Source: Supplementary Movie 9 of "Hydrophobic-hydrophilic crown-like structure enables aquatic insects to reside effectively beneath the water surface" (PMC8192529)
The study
The authors study larvae of Dixa longistyla (Diptera: Dixidae), which live just under the water surface with the ventral side facing it. The ventral side of the hind segments carries five crown-like structures with hairs, and the body ends in a terminal complex. The authors use microscopy, contact-angle measurements, pull-off tests and swimming videos to ask what the crowns do.

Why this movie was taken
It shows control (untreated) Dixa larvae swimming. It is to be compared with Dixella subobscura larvae, of the same family but without crowns, and with Dixa larvae whose crowns were treated with sunflower seed oil. Swimming was filmed with a digital camera or a 1000-fps high-speed camera under LED light; which was used for each shot is not stated. There is no fluorescent marker. The first and last frames differ in magnification and background, so the file seems to join more than one shot. Many frames are repeats. No clock or scale bar is visible in these two frames, and playback speed is not stated.

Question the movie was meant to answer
How do untreated Dixa larvae move their bodies when they swim, and what path and posture do they take relative to the water surface?

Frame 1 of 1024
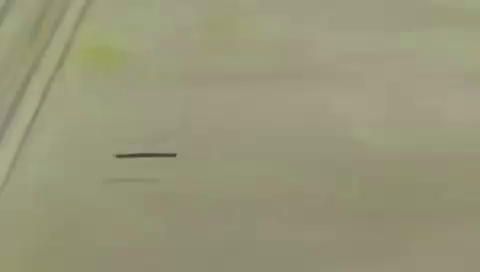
The animal is a single Dixa longistyla larva, a slender, legless-looking midge larva that must stay at the water surface to breathe air and feed. Segmental muscles working against a fluid-filled, flexible trunk bend the body. From other work, dixid larvae breathe through spiracles near the tail end, filter-feed, and rest at the surface in a reversed U (PMC6684581). In this species the ventral side faces the surface, and the five hairy crowns on the hind segments probably hold the surface film and keep the body hanging beneath it while it moves. How they grip is not shown here; the study describes hydrophilic crown structures that the oil was meant to cover, so water-wetted parts may matter as much as hairs that repel water. The oil treatment and the crownless Dixella test that idea; this untreated larva gives the baseline posture, stroke and path.

Here the larva holds its trunk almost perfectly straight, with no U-fold or lateral bend, so it is either resting or caught between strokes; one frame cannot say which. The fainter parallel line beside it is probably its shadow on the dish floor, which would place the body well above the bottom and fits a position at the surface, though a reflection is possible. Crowns, hairs and terminal complex are not resolved at this magnification, and head and tail cannot be told apart with confidence.

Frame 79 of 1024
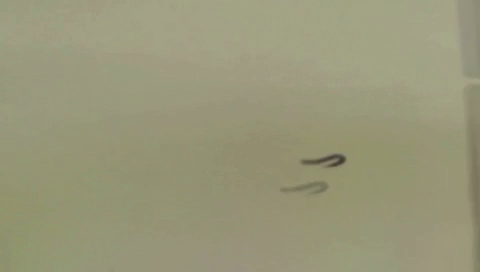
The larva rests straight until about frame 9, makes one stroke to each side (frames 11 to 17), holds itself straight and almost still through about frame 25, and from frame 27 swims without a break. Swimming can therefore come as a single pair of strokes or as a train. It drives itself with strong sideways bends concentrated in one half of the body. That half curls to one side into a tight hook and then to the other side, where it is folded back now, while the opposite half stays only gently curved. From frame 27 this repeats for about seven left-right cycles, roughly seven movie frames each; unknown playback speed prevents a true rate. The curling end is often blurred, so it moves fastest, and it faces the direction of travel. It is probably the head and thorax, bent by muscles shortening on alternate sides, with the straighter trailing half being the crown-bearing hind body; the tail cannot be identified here.

The larva has left one dish wall and is nearing another edge, with the camera following, so the strokes produce real travel. Its companion image copies each bend at a nearly constant offset, supporting a shadow and a fairly constant depth, as expected if the larva stays at the surface. Whether the crowns hold it there is not visible.

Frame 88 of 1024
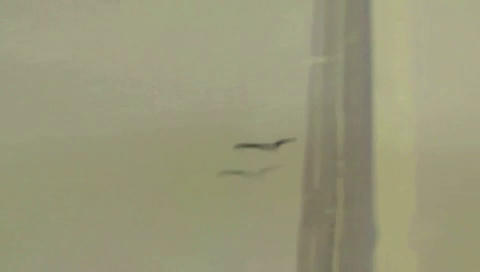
The larva completes about one full left-right stroke cycle. Its leading half unfolds from a tight hook, straightens, hooks to the opposite side, straightens again and hooks back to the original side. It is now swinging outward again, its front blurred by speed or by frame blending. Muscles on the two flanks probably shorten in turn. Sampled this closely, one cycle takes roughly eight movie frames, but unknown playback speed prevents a true rate.

The trailing end gains most ground on the dish edge while the front folds, and less while it straightens. The fold therefore probably acts as a power stroke, sweeping the front backward against the water, with unfolding as recovery that reaches ahead. The trailing trunk, presumably crown-bearing, swings askew with the opposite-side stroke and then back, so alternating strokes cancel much of the turning and keep progress nearly straight, over a body length in all. The shadow's offset remains constant, so no dive is evident.

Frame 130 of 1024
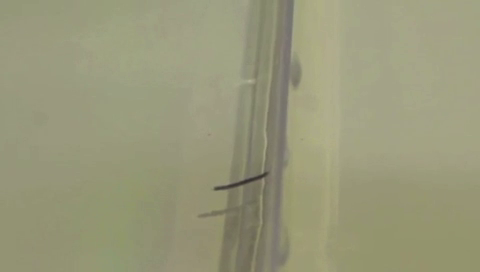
The larva has reached the dish edge and stopped swimming. One more hook, at about frame 91, carries it over the remaining gap; by frame 93 the trunk is straight, and from about frame 95 its leading end stays against the wall. The hooking strokes cease and the trunk remains nearly straight, so the flank muscles have apparently stopped their alternating contractions. This supports reading the straight posture of the first frame as rest.

The trailing half swings one way soon after arrival (frames 95 to 97), stays almost steady until about frame 113, then creeps further the same way by about 10 degrees, turning the body about its held front. With no hooking to drive it, the quick swing is probably residual momentum, and the later slow pivot, after a pause, is more likely drift or pull from the curved water surface at the wall; small muscle adjustments are not excluded. The leading end sits on a pale line that may be the waterline. In other dixids, larvae often rest at such edges. The shadow offset is unchanged, so the larva has not sunk while still, though no crown contact can be seen.

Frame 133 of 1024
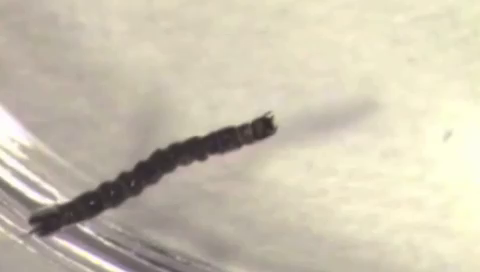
A new shot begins here, so nothing links this posture to the earlier rest, and this may be another larva. The animal is at rest in a shallow, open S, without hooking strokes and without visible movement over the two frames of this shot.

The closer view now shows the body plan. The trunk is a chain of bulging segments separated by constrictions, which would let it bend. The forked end with a thin point, at the dish wall, is probably the terminal complex, and the opposite end, with small prongs like antennae or mouth brushes, is probably the head, facing open water.

At least three bright spots lie along the midline of segments nearer the forked end. They could be light glinting from the crowns or from small air contacts there, which would fit a ventral side turned up toward the surface, but hairs and trapped air are not resolved. This is the resting baseline for judging the coming strokes.

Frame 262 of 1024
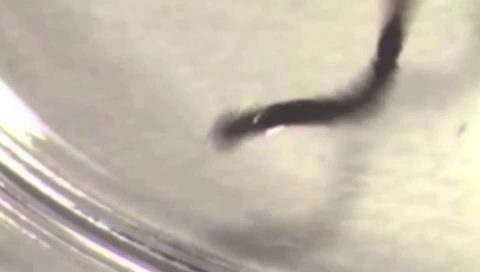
The larva leaves its resting place at the wall and swims into open water head first, with two full strokes and the start of a third. Until about frame 171 it only pivots slowly about its tail, and by frame 179 it has straightened. The first stroke then begins: its front half folds to one side, lies back along the trunk by frames 187 to 191, and has unfolded by 215. The second fold, to the opposite side, is complete by about 227 to 231 and is the one that carries the tail clear of the wall, by nearly half a body length. The front then opens slowly, and the larva almost pauses near frame 253. At 259 it starts to bend toward the first side again, and it is bent sharply now, with the head out of view. The forked terminal complex trails, which supports the earlier guess that head and thorax make the stroke, probably by alternating flank contractions. Folding takes about ten movie frames and unfolding more than twice as long.

The hind trunk bends less but its tip is blurred now, so it swings too, perhaps recoiling from the front's sweep. Once the strokes start, bright glints appear beside the hind segments, some outside the body outline. They are probably light from water surface dimpled around that region, suggesting the hind body stays at the film. Crown contact itself is not resolved, and no dive is evident.

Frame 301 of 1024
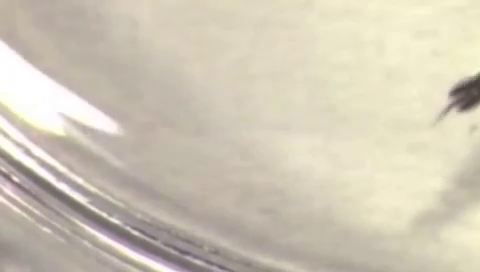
The larva finishes the stroke begun just before frame 262 and swims out of view head first, leaving only the forked terminal complex now. Its front half folds completely back along the trunk by frame 269, then begins to unfold by 275. The tail end gains ground quickly during the fold, slows to about a quarter of that speed while the front opens, then surges again from about 293 to 297, faster than before. This supports the fold as power stroke and unfolding as recovery, though the front is out of view during the second surge.

As that surge begins, the hind trunk swings sharply the other way. It did the same during the earlier opposite-side stroke, so it is probably recoiling from another stroke to that side, although its own muscles may help. During the slow phase, bright spots recur along successive hind segments while these stay gently curved, as expected if their ventral side, where the crowns lie, keeps facing the surface. The shadow's offset hardly changes, so no dive is evident. Crown hairs and held air remain unresolved.

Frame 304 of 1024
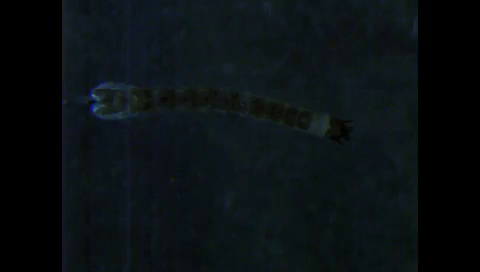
A new shot begins here, so this larva cannot be linked to the swimmer that just left view. It rests or pauses between strokes: the trunk holds one shallow bend and does not move between the two frames of this shot. If this is the high-speed footage, so short an interval could not separate true rest from a brief pause.

The closer view firms up the body plan. The dark end with short prongs, joined to the trunk by a pale, less pigmented segment, is probably the head with its antennae or mouth brushes. At the other end, paired lobes flank a thin point, as expected for the terminal complex. Their bright rims probably come from fringing hairs or from the water surface curving against them, which in other dixids surrounds the breathing spiracles. Crown rings cannot be made out on the hind segments in this dim picture, so surface contact there remains unseen.

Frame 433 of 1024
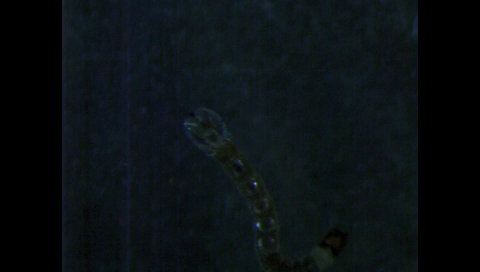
The larva makes one large sideways stroke and turns into a new heading. Muscles along one flank probably shorten first: the slight opposite bend reverses by frame 325, becomes a V by about 337 to 347, and brings the head back beside the trailing hind trunk by 369. The tail end is drawn forward by about two terminal complex lengths, mainly during this fold, then gains little ground while the front unfolds, again fitting power and recovery phases. As the front opens, the bend moves nearer the head, unrolling the trunk behind it. The hind trunk turns by about 65 to 70 degrees during the fold, then swings partly back, probably in reaction to the front sweeping outward. Most of the new heading remains, since no opposite stroke has yet balanced the first.

About five ring-like marks with dark centres and bright rims now line successive hind segments, matching the number of crowns; filmed from above in the same study, a Dixa larva's crowns look like ovals with a dark centre. They remain near the midline, apart from blur in the fold, so the hind body bends sideways without rolling, as expected if the crowns keep facing the surface. The rims may be curved water around them or their hair rings, but trapped air is not resolved.

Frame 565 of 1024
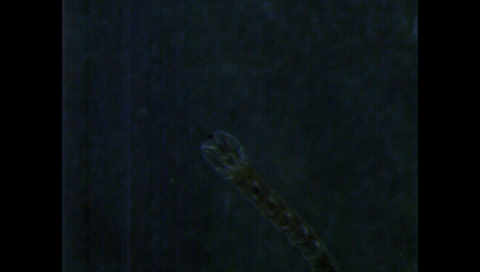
The larva finishes recovering from the stroke: its front swings outward and leaves view by about frame 469, while the hind trunk straightens behind it. The remaining curve opens from the terminal complex forward, continuing the unrolling seen earlier, probably as the contracted flank muscles relax and the opposite flank and the trunk's elasticity reset the body. The tail end hardly moves at first, then from about frame 475 follows slowly along the body's own axis, covering less than a terminal complex length. The creep reaches a constant speed by about frame 490 and holds it to the end, and no new bend enters the visible trunk. It is therefore probably the slow forward glide left by the stroke, uncovered once the front stops pushing the tail back. It does not visibly slow, however, so gentle movement of the hidden front is not excluded.

The crown-like marks stay along the midline and in similar focus, so the hind body neither rolls nor visibly sinks. Their bright glints fade, probably because the straightening segments meet the lamp at a new angle; with dark centres still visible, this is not good evidence of lost surface contact.

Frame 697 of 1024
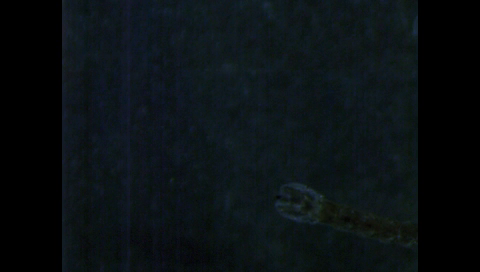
The larva makes a second large power stroke, to the side opposite the first, showing that the two flanks work alternately in this shot too. It begins at the start of this interval: the tail end, which had been creeping straight ahead, starts to swing sideways by about frame 571 to 577 as the trunk begins to curve. By 609 the trunk bends sharply, and by 631 it is folded into a U with the dark head and pale neck back beside the terminal complex. The other flank's muscles probably shorten in sequence to drive this. The tail end advances by more than two of its own lengths, almost all during the fold, while the hind trunk counter-rotates by about 50 degrees against the sweep of the front, undoing the turn left by the first stroke.

By 675 the bend is travelling toward the head and unrolling the trunk, and by 697 the front is out of view. The hind trunk swings partly back again, and the tail end slips sideways and slightly back instead of gaining ground, again fitting a recovery phase.

Bright glints return on the hind segments within the bend, supporting the view that their earlier fading reflected lighting angle. The terminal complex stays spread flat and in similar focus, so no roll or dive is evident.

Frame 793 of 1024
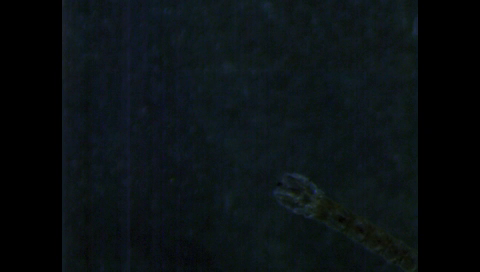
The larva is still in the recovery phase of its second stroke and gains almost no ground. The hind trunk keeps swinging back in the same plane as the stroke, by about 15 to 20 degrees, so it regains part of the turn it made during the fold. It turns fastest up to frame 729, then slows and stops by about 745 to 761, while the tail end slips sideways and slightly back. The remaining curve passes forward out of view, leaving the hind trunk straight. The hidden front is probably swinging outward, with the hind body turning in reaction until water drag stops it. After two opposite strokes the hind body points closer to its original heading than after the first alone.

From about frame 761 the tail end creeps forward by only a small fraction of a terminal complex length. This resembles the slow creep that followed recovery from the first stroke, when no bend accompanied it, so a weak glide is likelier than a new stroke, though the front is hidden.

The terminal lobes stay spread and the dark midline marks stay centred and similarly focused, so neither roll nor dive is evident. Crown contact with the surface remains unresolved.

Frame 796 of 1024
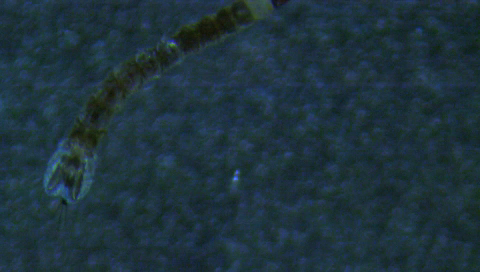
A new shot begins here, so the previous swimmer cannot be followed further, and this may be another larva. The larva rests or pauses, with no visible movement over the two frames of this shot. If this is high-speed footage, that is too short to tell the two apart. Its front trunk is almost straight, while the hind trunk holds one smooth, shallow bend. This differs from a power stroke, in which the front folds, so it may be relaxed posture or the last curve left from a recovery.

The terminal complex is now clearer: paired lobes sit symmetrically within a broad pale margin, and fine bristles extend from a dark tip. The margin is probably a hair fringe, water film curving against it, or both, as expected if the tail end spreads at the surface for breathing. Bright glints and short projections edge the mid-trunk and may be hairs or prolegs, but crown rings cannot be identified, so contact with the surface remains unproven.

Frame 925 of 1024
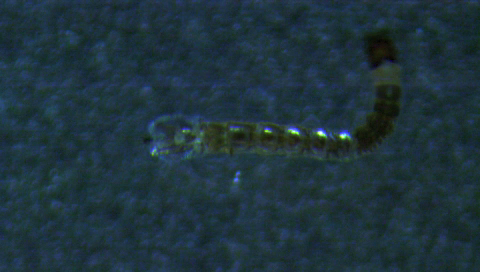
The larva makes a large power stroke and is now recovering. At frame 817 the front trunk bends against the slight opposite curve still held behind, and by 839 the body is a tight U with the head beside the terminal complex. One flank's muscles probably shorten to drive this, and the hind trunk counter-rotates as the front sweeps back. The resting curve of frame 796 thus lay opposite to the coming stroke, as in the earlier shot, fitting a leftover recovery bend or a preparatory one.

The tail end advances over two terminal complex lengths, nearly all by frame 861. It then stalls and slips slightly sideways while the front swings outward, the bend moves toward the head and the hind trunk turns partly back.

As motion slows, five dark-centred marks with bright rims reappear along the hind segments, matching the crown number. They stay near the midline beside the spread tail lobes, so no lasting roll or dive is evident. The rims may be curved water around the crowns, but trapped air remains unresolved.

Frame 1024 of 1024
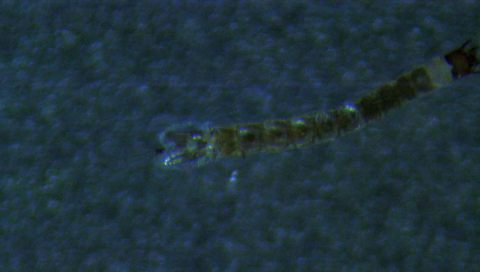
The larva completes its recovery and then creeps forward. The front trunk swings out from roughly a right angle to a shallow curve, fastest up to frame 958 and almost finished by 975, probably as the stroke-side flank muscles relax and the opposite side resets the trunk. The hind trunk turns the other way by about 10 to 15 degrees, and the tail end slips back slightly until about frame 945. The head sharpens as it slows, revealing its prongs.

From about frame 975 the whole body creeps head first along its axis, by roughly a quarter of a terminal complex length, with its shape almost unchanged; head and tail move at the same speed. With the front visible and not bending, this is probably a glide, and it supports reading the creeps of the previous shot the same way. It does not slow within the shot, so slow surface flow is not excluded, though a small speck nearby hardly moves. The remaining curve resembles the frame 796 posture, favouring a leftover recovery bend there.

The crown-like glints fade as the segments turn, and the dark centres stay near the midline. One tail lobe now looks narrower than the other, unlike the symmetric pair before the stroke, so a slight tilt of the tail end is possible. It stays in focus, and no gross roll or dive is evident, though crown contact remains unproven.

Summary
The untreated larva swims by folding its front half sideways, probably with the muscles of one flank, then unfolding it while the hind body trails; successive folds go to opposite sides. The movie joins four shots, perhaps of different larvae. Successive opposite strokes lie about 3 to 4 movie frames apart in shot 1, 30 to 40 in shot 2 and about 260 in shot 3, so the shots almost certainly play at different speeds and frame numbers cannot give rates.

In shot 1 (frames 1 to about 130), a straight larva makes one pair of strokes (11 to 17), pauses straight (19 to 25), then swims with alternating strokes, one cycle taking seven to eight movie frames. It makes its last fold at about frame 91, reaches the dish edge by 95 and rests. In shot 2 (133 to about 301), a larva rests with its tail at the wall, starts stroking at about frame 181, and swims out head first, folding fully at about 189, 229 (opposite side) and 269. Shot 3 (304 to 793) shows two large strokes to opposite sides, folding fully at about frames 369 and 631. Shot 4 (796 to 1024) shows one stroke, folded at about 840, then recovery and a weak glide from about 975. The tail end advances mainly during folding. Crown-like marks remain on view along the hind segments, as expected if the ventral side keeps facing the surface.

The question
The movie answers this partly. The body movement is clear: the larva swims head first with sideways U-shaped folds of the front half, alternating sides (frames 27 to 91, 181 to 269, 319 to 631), while the hind trunk counter-rotates (319 to 369, 571 to 631, 817 to 861). Over a full cycle the path is nearly straight, covering a little more than a body length (frames 79 to 87), although a single stroke turns the hind body strongly: by about 65 to 70 degrees at frame 367. The opposite stroke then turns it back, so alternation keeps the heading.

The posture evidence is indirect. The shadow's nearly constant offset (shots 1 and 2), and midline marks and tail lobes in steady focus (433 to 1024), favour horizontal swimming at the surface without gross rolling or diving. The dark-centred marks look like the crowns of a Dixa larva filmed from above in the study's first supplementary movie, which supports their identification. No side view shows the waterline here, and crown contact or held air is never resolved. The crowns' role needs the oil-treated and Dixella movies.

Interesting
First, during recovery the bend moves toward the head, unrolling the trunk from behind (frames 369 to 433, 631 to 675, 861 to 925). The hind trunk swings partly back meanwhile, but the tail end loses little ground. Unrolling in this order could limit backward thrust while the front resets. I am fairly confident of the pattern, less so of its purpose. Midline curvature tracking with muscle recordings would test it.

Second, advance nearly stops once folding ends, leaving only a slow, steady creep (about 490 to 560, and from about 975). Drag, perhaps including surface-film resistance, may quickly absorb momentum. I am moderately confident; the hidden front in shot 3 weakens the case there, and the creep does not visibly slow as a simple glide should. Calibrated tracking, with flow imaging and altered surface tension, would test it.

Third, the terminal lobes stay open through the slower, well-resolved phases of swimming, though one looks narrower after the stroke in shot 4. They might keep the spiracles open to air, or resist rolling and sideways slip. The open lobes are visible, but either function is a guess. Side-view filming could show air contact, and trimming or wetting the fringe should increase roll or slip if it stabilises the body.

